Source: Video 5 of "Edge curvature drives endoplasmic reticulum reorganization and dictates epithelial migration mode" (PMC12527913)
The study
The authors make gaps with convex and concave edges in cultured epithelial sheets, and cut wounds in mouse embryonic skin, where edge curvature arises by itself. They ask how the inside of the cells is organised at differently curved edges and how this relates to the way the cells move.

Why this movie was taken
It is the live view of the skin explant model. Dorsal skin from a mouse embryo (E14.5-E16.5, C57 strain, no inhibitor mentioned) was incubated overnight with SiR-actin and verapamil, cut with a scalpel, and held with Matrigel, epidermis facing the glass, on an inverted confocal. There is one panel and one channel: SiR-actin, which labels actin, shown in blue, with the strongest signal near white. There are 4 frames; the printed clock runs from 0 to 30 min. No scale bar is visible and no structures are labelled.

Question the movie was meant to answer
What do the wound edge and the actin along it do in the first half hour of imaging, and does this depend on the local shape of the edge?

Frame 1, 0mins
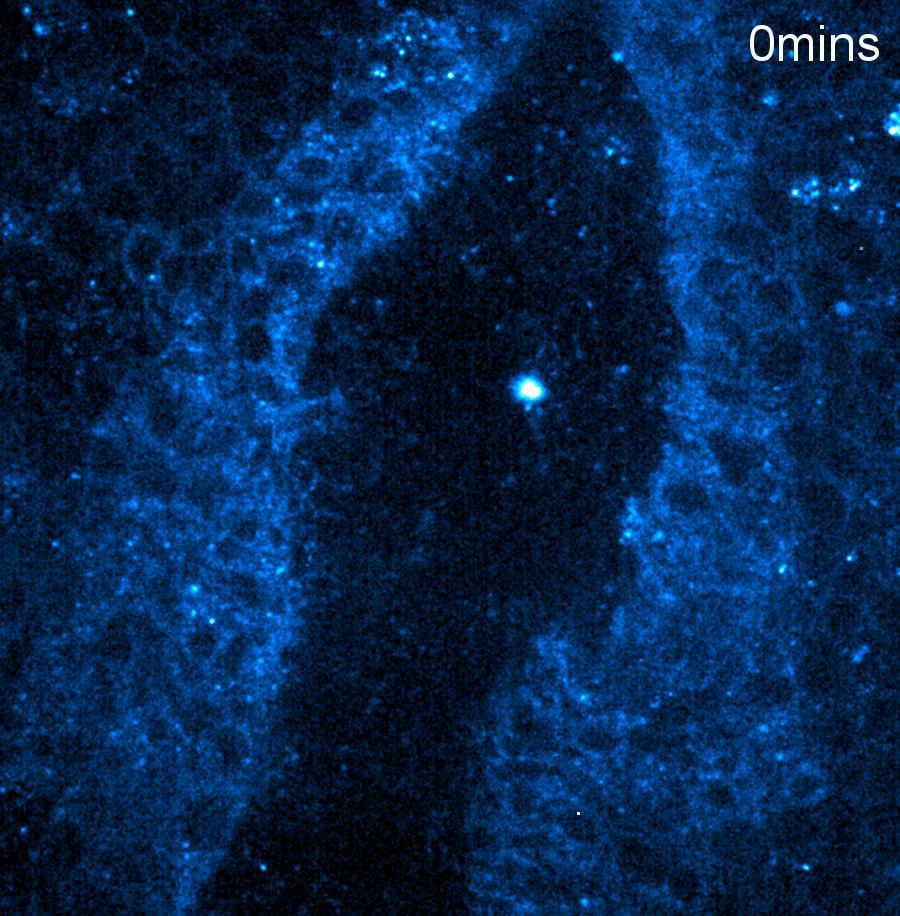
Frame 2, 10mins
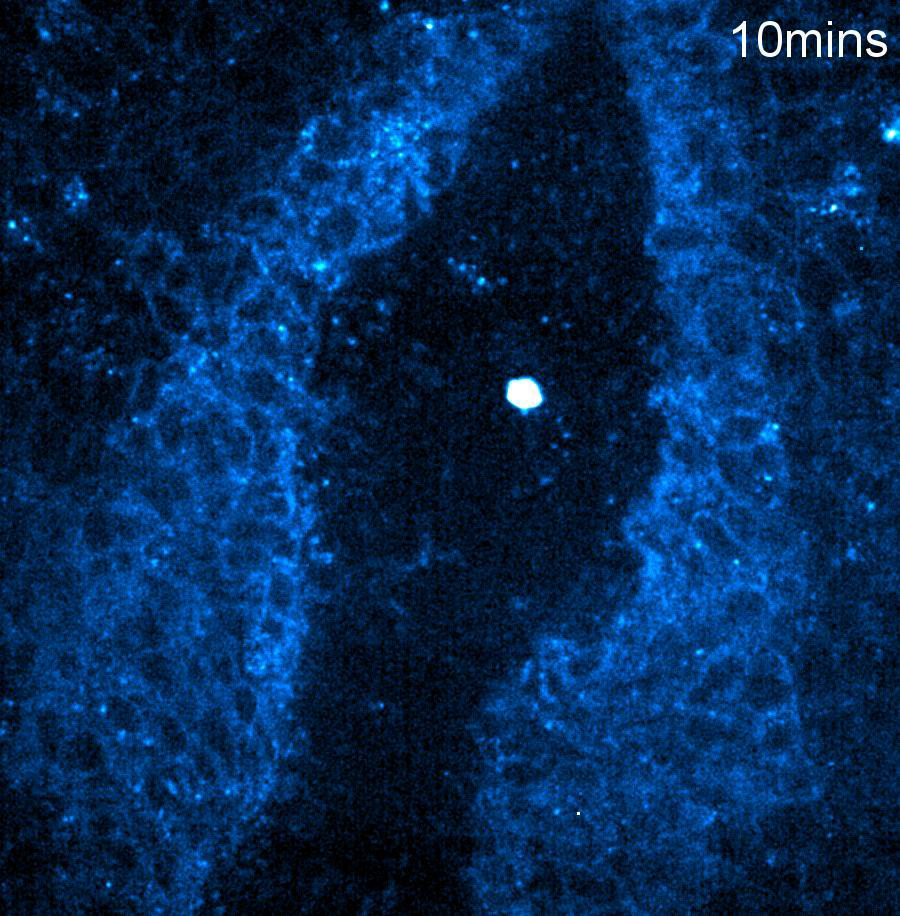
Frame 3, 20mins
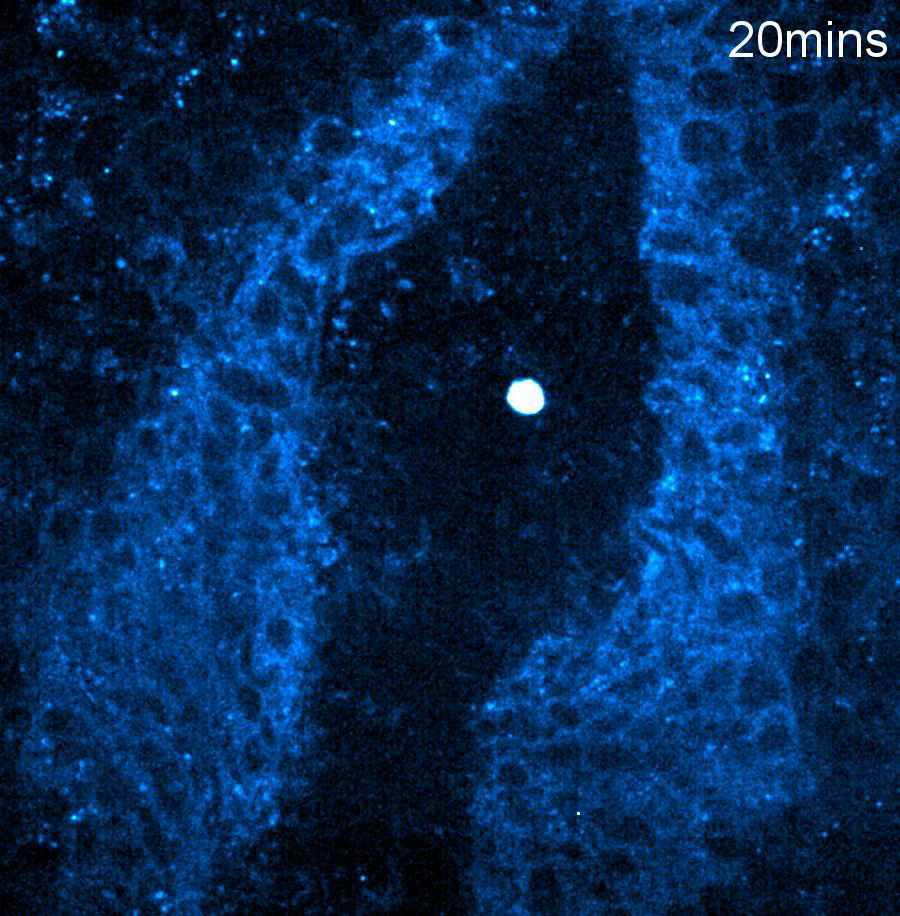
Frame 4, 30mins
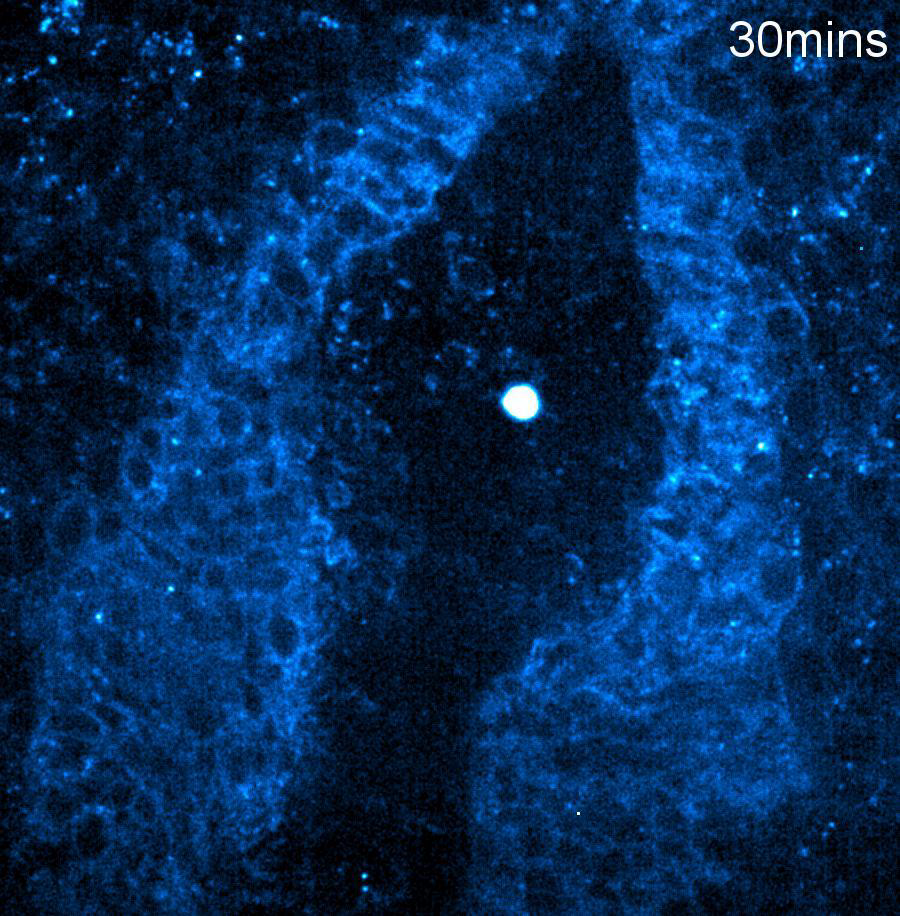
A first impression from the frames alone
An oblique wound edge becomes kinked, and the thin actin line lies on the newly angled segment. At 0 min this margin slopes fairly evenly toward the notch. By 10 to 30 min a step is clearer: the part above has moved into the gap, the notch apex has hardly moved, and the thin SiR-actin line borders the segment joining them. The notes describe the line but not the change of edge shape around it. The movie suggests that curvature is created during closure, and that actin may accumulate where neighbouring stretches move by different amounts. This is inference: actin could instead pin the notch and so cause the kink, or the segment could be a fold of the sheet coming into focus.

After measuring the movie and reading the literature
An old bend gains a clear actin line
At one place on a cut in mouse embryo skin, a thin actin line becomes clear within 30 minutes along a bend in the wound edge that was already present at the start, while the edge beside it creeps forward by about 2 to 4 micrometres; whether the movement, the actin or a change of focus comes first cannot be told.

What cannot be tested comes first: there is one explant, one bend and four frames, so neither cause nor order can be settled, and no other skin movie exists to repeat it.

The first reader saw an even slope become stepped, with a thin actin line on the newly angled piece, and proposed that uneven movement creates curvature and that actin gathers there.

The uneven movement is real. The edge above the bend and the corner itself advanced 11 to 25 px in 30 min (about 2 to 4 um), while the segment and notch stayed within 2 px. The line is real as well. Its contrast against the cell interior rises from 0.76 to 1.32, and at 30 min it is the strongest of the 18 margin stretches that could be measured.

The new kink is not confirmed. At 0 min the notch already turns 32 degrees and the corner 19. The segment then tilts 9 degrees further, the corner ends at 19, and the notch turn rises and falls. Such a change of tilt is ordinary here: 12 of 20 stretches, this one included, changed as much, and none of the other measurable ones has an equal line. That counts against actin simply following uneven movement.

Focus is a serious concern. Between 0 and 10 min a bright body in the gap grows from 186 to 706 saturated pixels, and the actin pattern in the upper band matches little better than unrelated tissue, whereas it matches well from 20 to 30 min. Three results speak against focus as the whole story: the pattern at the segment and notch still matches above chance in the first interval, sharpness is steady, and the line goes on gaining contrast later, when the match is good.

Some results favour the first reader. Corner advance (0, 3, 15, 17 px) and line contrast (0.76, 0.96, 1.12, 1.32) rise together, and the rim peak brightens from 250 to 293. The interior dims too. Timing therefore leaves that reading open, at about 17%.

The most likely account, about 60%, is that an existing concave bend gains the actin rim the authors describe for concave edges within 30 min. They crop this same corner as their concave example and plot rising curvature in MDCK cells. The nearest earlier work, PMC4510701, found concave edges rich in actin and faster than convex ones. Here the concave apex stands still. At one site, with focus uncertain, that is a lead and not a finding.

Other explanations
A. Unequal advance sharpens the bend and actin gathers there (first reader): about 17%. For: corner steps 0, 3, 15, 17 px and line ratio 0.76, 0.96, 1.12, 1.32 rise together; rim peak rises. Against: bend present at 0 min; corner turn unchanged (19 to 19 deg); 11 of the other 19 stretches changed tilt at least as much, and none of those with a measurable ratio matches the segment's line at 30 min.
B. Actin pins the notch: about 8%. For: the lined segment is static. Against: unlined or weakly lined edge below the notch is also nearly static (-4 px); no tension test.
C. Plane change or fold accounts for shape and line: about 15%. For: bright-body jump, poor match in the upper band at 0 to 10 min, dark tissue behind both bands. Against: segment position stable within 2 px; ratio still rises from 20 to 30 min, when the match is 0.82.
Whole-field drift is excluded as the sole cause: regions move differently (lower left about +15 px in x, upper band near 0).

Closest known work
Nearest: PMC4510701 (passages opened): actomyosin cable strongest at negative curvature, continuous with and mechanically coupled to positive regions, in MDCK gaps and fly notum. Same: actin on a concave stretch beside a convex one. Differs: there concave regions advance faster and convex ones wait; here, at one site over 30 min, the concave apex stays still and the corner advances. That contrast is all that is left as new, and it is untested.
PMC12527913 (source; passages and figures opened): same movie and line, read as actin at a concave edge.
PMC10482382 (passages opened): MDCK concave fronts assemble actin cables with feedback on tension; no skin.
PMC8126771 (passages opened): purse strings and crawling in mouse hindbrain neuropore; larger scale, hours.
PMC9508246 (passages opened): actin cables at mouse fetal wound margins; no local curvature in the passages read.

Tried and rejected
Single-threshold tracing gave outliers at 0 min, replaced by 16-setting medians. Direct 0 to 30 min patch tracking discarded: shifts near the search limit or at odds with stepwise ones. Global registration: regions disagree. My earlier claim that rim brightness is flat after 10 min is withdrawn: the local peak rises 264, 287, 293, although the depth-averaged value is nearly flat. My earlier use of the 0 to 10 min plane change as the cause of the line is weakened, since the line stands out only from 20 to 30 min. Margin-wide control: 20 stretches, 18 with a usable 30-min ratio. Six searches returned nothing closer (34 include the hits used).

